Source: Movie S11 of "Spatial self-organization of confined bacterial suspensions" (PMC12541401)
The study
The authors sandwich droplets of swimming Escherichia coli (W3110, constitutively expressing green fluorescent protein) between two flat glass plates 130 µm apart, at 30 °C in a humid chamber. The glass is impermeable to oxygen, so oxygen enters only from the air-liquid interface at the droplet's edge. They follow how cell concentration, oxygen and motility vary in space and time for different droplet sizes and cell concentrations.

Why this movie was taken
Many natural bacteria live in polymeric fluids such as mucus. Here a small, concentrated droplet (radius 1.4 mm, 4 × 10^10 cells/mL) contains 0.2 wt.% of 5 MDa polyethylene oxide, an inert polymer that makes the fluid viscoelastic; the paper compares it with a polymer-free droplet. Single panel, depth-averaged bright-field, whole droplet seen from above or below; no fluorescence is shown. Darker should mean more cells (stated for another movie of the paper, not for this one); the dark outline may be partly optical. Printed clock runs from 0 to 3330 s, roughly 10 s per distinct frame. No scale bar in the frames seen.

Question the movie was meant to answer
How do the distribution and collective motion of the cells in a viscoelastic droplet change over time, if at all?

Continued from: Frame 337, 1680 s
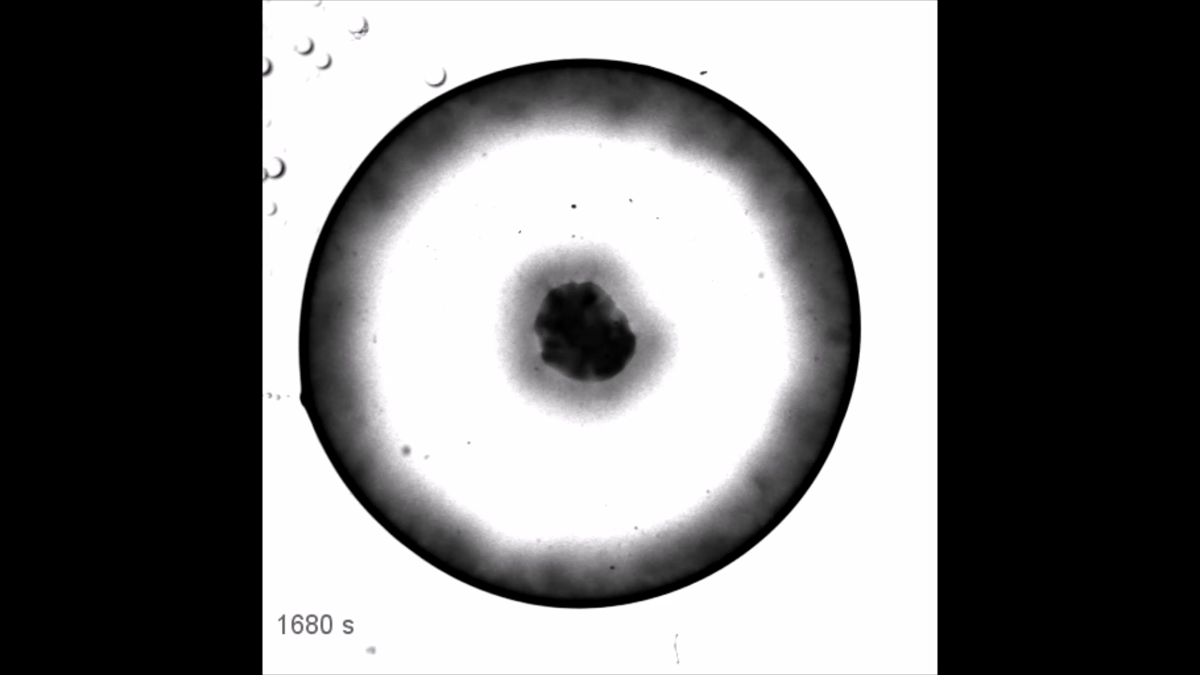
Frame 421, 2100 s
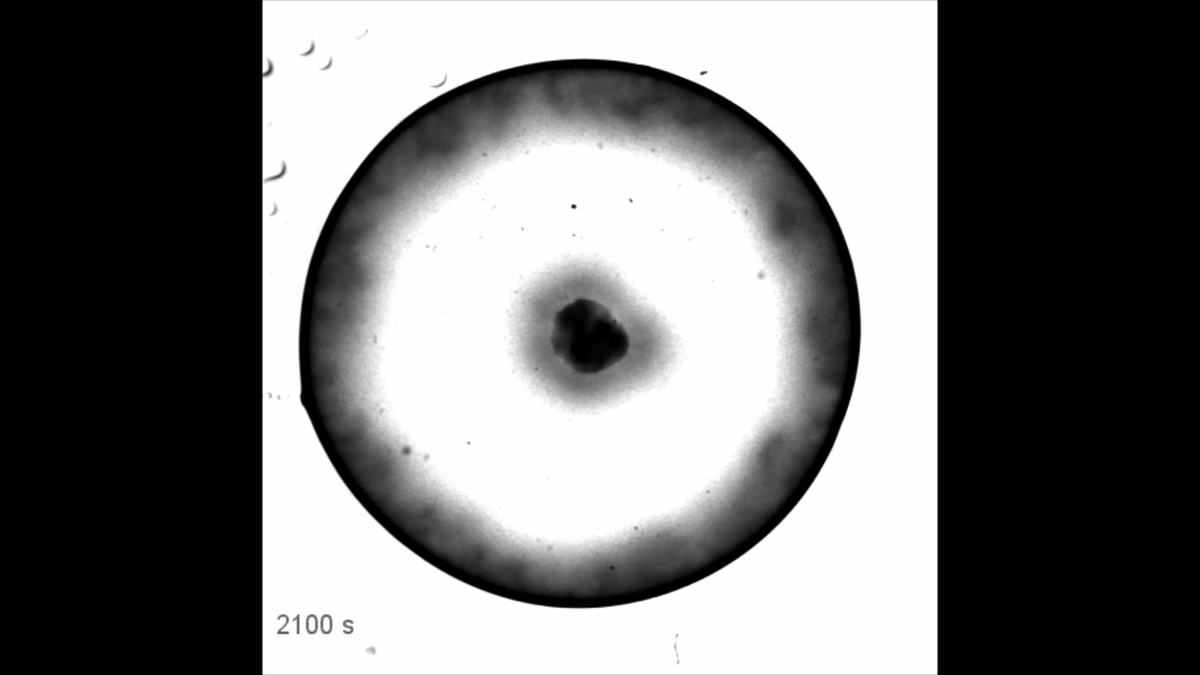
The stalled core keeps shrinking, and probably now loses cells as well as being squeezed. Its radius falls from about 0.25 to 0.19 mm, roughly 0.14 µm/s, removing over 40% of its area. The surrounding band's outer margin retreats less, so the swimmer zone widens slightly, as expected if core cells regain oxygen and motility at the border and join it. The core is too dark to tell whether its cells also pack closer.

Stirring still remodels the core: pale clefts and dark clumps change, and the border becomes angular, with a corner that sharpens by about 2030 s and rounds off by 2100 s. The band's bulge stays on the same side throughout, so a lasting asymmetry, perhaps in oxygen supply or core shape, probably outlives individual swirls.

At the air interface, the collar spreads modestly inward along parts of the rim. Its patches keep rearranging, while the contrast between them stays at the lower level reached by 1680 s. Oxygen-fed collective motion thus probably persists despite the polymer, through a more evenly crowded population.

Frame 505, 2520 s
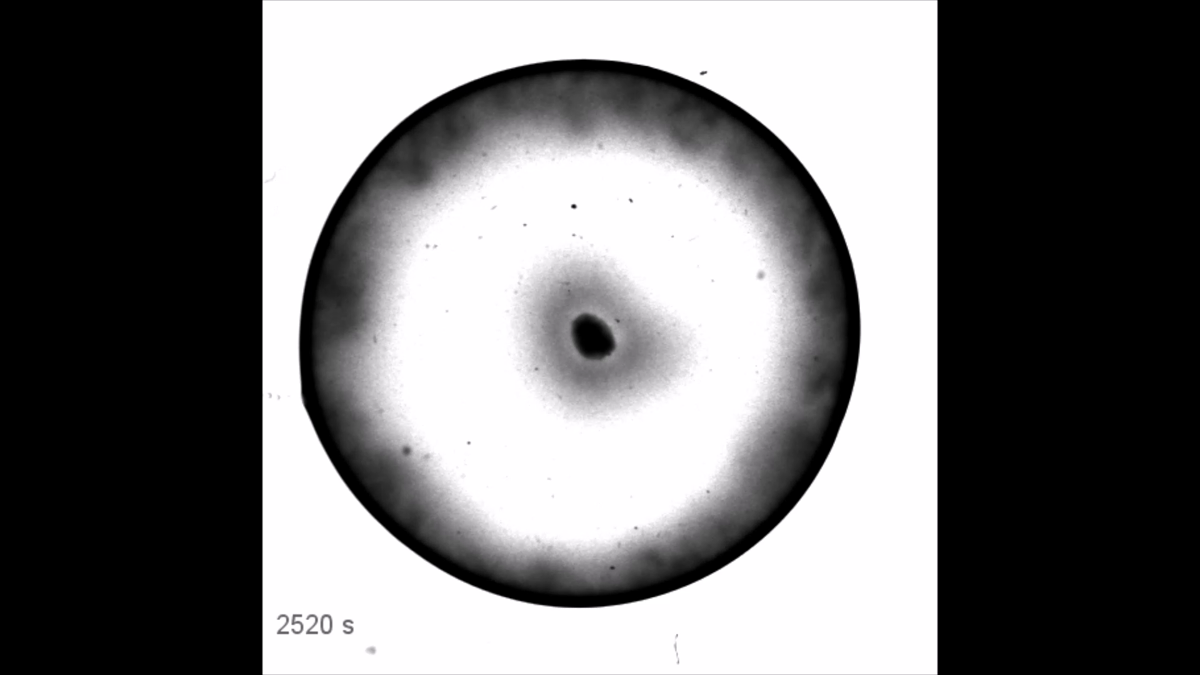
The stalled core is breaking up, and its cells are probably joining the swimmers around it. Its radius falls from about 0.19 to 0.12 mm, removing over 60% of its area, while the surrounding swimmer zone stops retreating and spreads outward, most clearly along the persistent bulge. Squeezing alone would not expand that zone, so this strengthens the idea that oxygen reaching the border restarts stalled cells. At roughly 0.18 µm/s, shrinkage no longer slows as I noted before. The core loses area at nearly its earlier rate, as a fairly steady oxygen supply to a smaller cluster might produce.

Stirring of the core fades: its clefts and mottling go by about 2380 s, leaving a smooth oval. Swimmers in the wider, slightly paler zone are probably too dilute for strong collective jets, though the core's extreme darkness could hide internal motion.

At the air interface, the collar's patches keep rearranging with little net widening, so collective motion probably persists where oxygen and cells are both plentiful.

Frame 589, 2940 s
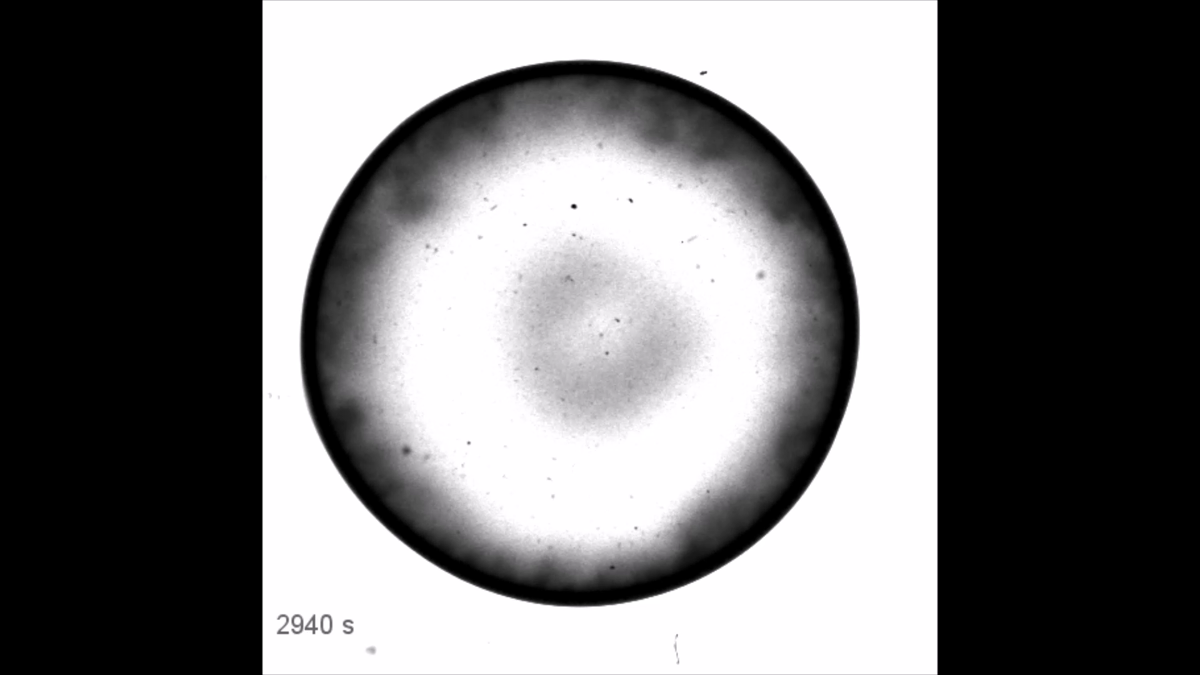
The stalled core dissolves completely, probably because oxygen now reaches the droplet centre and the last immobile cells regain proton motive force and swim off. It shrinks at a fairly steady area per time to a tiny remnant at 2870 s and is gone by 2900 s, so its radius falls fastest at the end, as steady erosion at the border would produce. Lower respiration as nutrients run down could also let oxygen reach this far.

A cell-poor halo opens around the core, faintly by 2590 s, widens to 2870 s, and has largely refilled by 2940 s. Revived cells probably leave the low-oxygen border quickly, up the gradient, and spread back once that gradient flattens. This favours depletion over refraction for the similar seam I noted earlier.

The swimmer zone widens slightly and pales, so its cells are dispersing; some probably join the collar. There, patches still shift and bulge inward, so collective motion probably persists in the polymer only where cells are crowded and oxygenated.

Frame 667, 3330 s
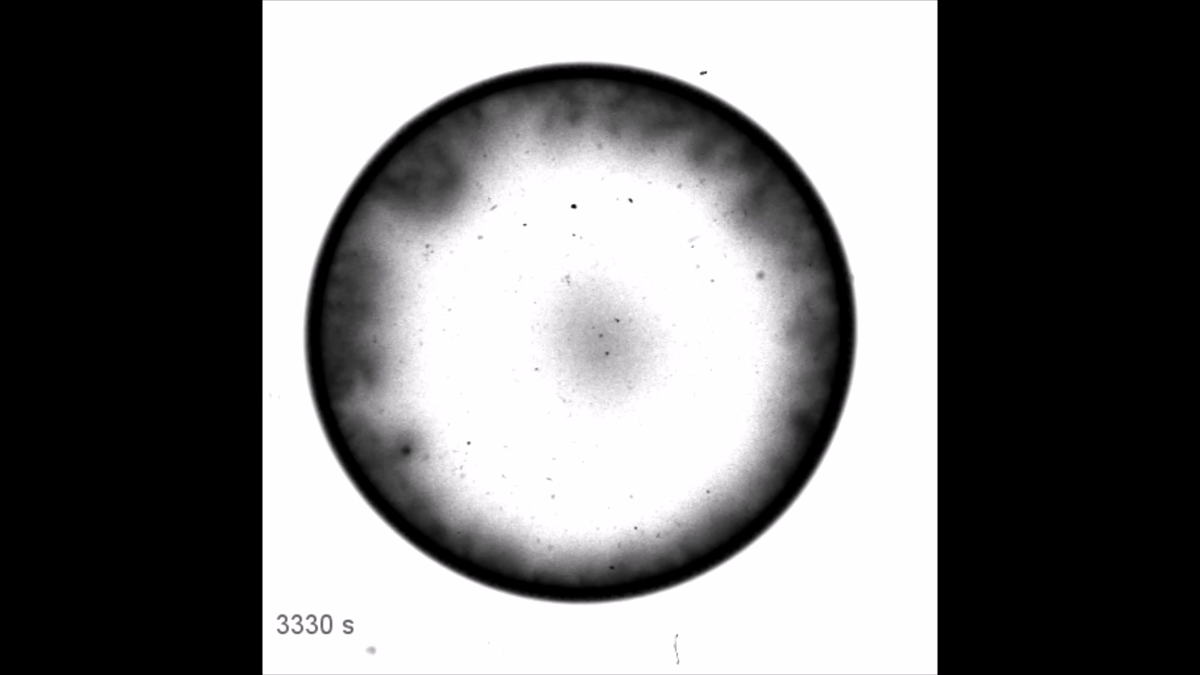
The remaining inner swimmers converge on the droplet centre, then slowly thin out, probably because they follow low or intermediate oxygen levels to the last place these exist. They fill the former core site by 3000 s. By 3070–3140 s the ring has become a single cloud, darkest in the middle, which then shrinks and pales, its radius falling overall from roughly 0.5 to 0.3 mm. This inward focusing suggests an oxygen minimum persists there, so my explanation that the halo refilled because the gradient flattened now looks doubtful. The later paling suggests cells leave for the collar, though the clear zone shows no obvious stream of them. Loss of motility in the centre remains possible.

At the air interface, crowded cells keep swirling: the collar breaks into larger lobes separated by paler gaps, and these curl, merge and move between views. Oxygen-fed collective motion thus probably persists for nearly an hour despite the polymer, now confined to the rim.

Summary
Swimming *E. coli* here probably consume oxygen faster than it enters through the droplet's edge, and their stirring and taxis then reshape its supply. By 10–50 s the cells split into an active outer zone and a poorly stirred core. From about 90 to 430 s they left the air-facing rim and formed a lobed band around the core, probably near a preferred or stalling oxygen level. Jets from this band folded cells through the core, most deeply around 430–470 s. The band then contracted and thinned. From about 550 s cells regathered at the air interface, and from 800 s their collar became patchy and restless. The core, probably of stalled cells, shrank from roughly 0.7 mm radius at 710 s to 0.19 mm at 2100 s, darkening for much of that time, and was gone by 2900 s, probably as oxygen restarted its last cells. Remaining inner swimmers focused into a fading central cloud, while the crowded collar kept swirling to 3330 s.

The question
The movie answers this clearly for distribution and partly for motion. Cells go from weakly sorted (0 s) to a band around a folded core (320 s), then a dense core plus collar (970 and 2100 s), and finally a collar with a faint central cloud (3330 s). Collective motion shifts from the band and its core-mixing jets to the edge collar, judged from patches that rearrange between views, so the polymer does not abolish it. The study's polymer-free small droplet also forms a sharp-edged, darkening core that contracts and dissolves, but its core is not folded, its outer zone never empties and no collar forms. Those differences may come from the polymer: other work finds that polymers make *E. coli* tumble less, swim faster and disperse more (PMC4938119), and that mucus elasticity enlarges collective flows of *Bacillus subtilis* (PMC10503537). A simulation in the study with greater cell diffusion and aerotactic sensitivity gives a collar and a shrinking centre, but no lobed band. Views 10 s apart give no reliable swirl speeds, oxygen was not shown here, and total darkness dips and recovers, so it is not a strict cell count. Sizes assume that the fully spread droplet has the stated 1.4 mm radius.

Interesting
First, cells abandon the air-facing rim and later return. Their oxygen preference may change, or a second group may prefer high oxygen. The reversal is clear; its cause is uncertain, since the droplet also widens early, with a sudden slip of its edge at 270–290 s. Compare aerotaxis-deficient (*aer tsr*) and non-motile cells, with oxygen imaging.

Second, the core stays sharp-edged while contracting and darkening. This does not need the polymer, because the polymer-free core does the same; what the polymer may add is the deep folding and clumping of core cells. Surrounding swimmers may compress the core. I am confident that it contracts, but not of the mechanism. Vary polymer size and concentration, and mix in fluorescent non-motile cells.

Third, the core dissolves after a cell-poor halo opens around it (about 2590–2870 s), suggesting that stalled cells revive and leave the low-oxygen border quickly. The polymer-free droplet shows a similar cell-poor gap, and its core, almost still while it lasts, is replaced by restless cells. I am moderately confident of release, less so of revival here, because darkness cannot show motility. Track sparsely labelled core cells with an oxygen sensor and membrane-potential dye, and remove outside oxygen during dissolution.

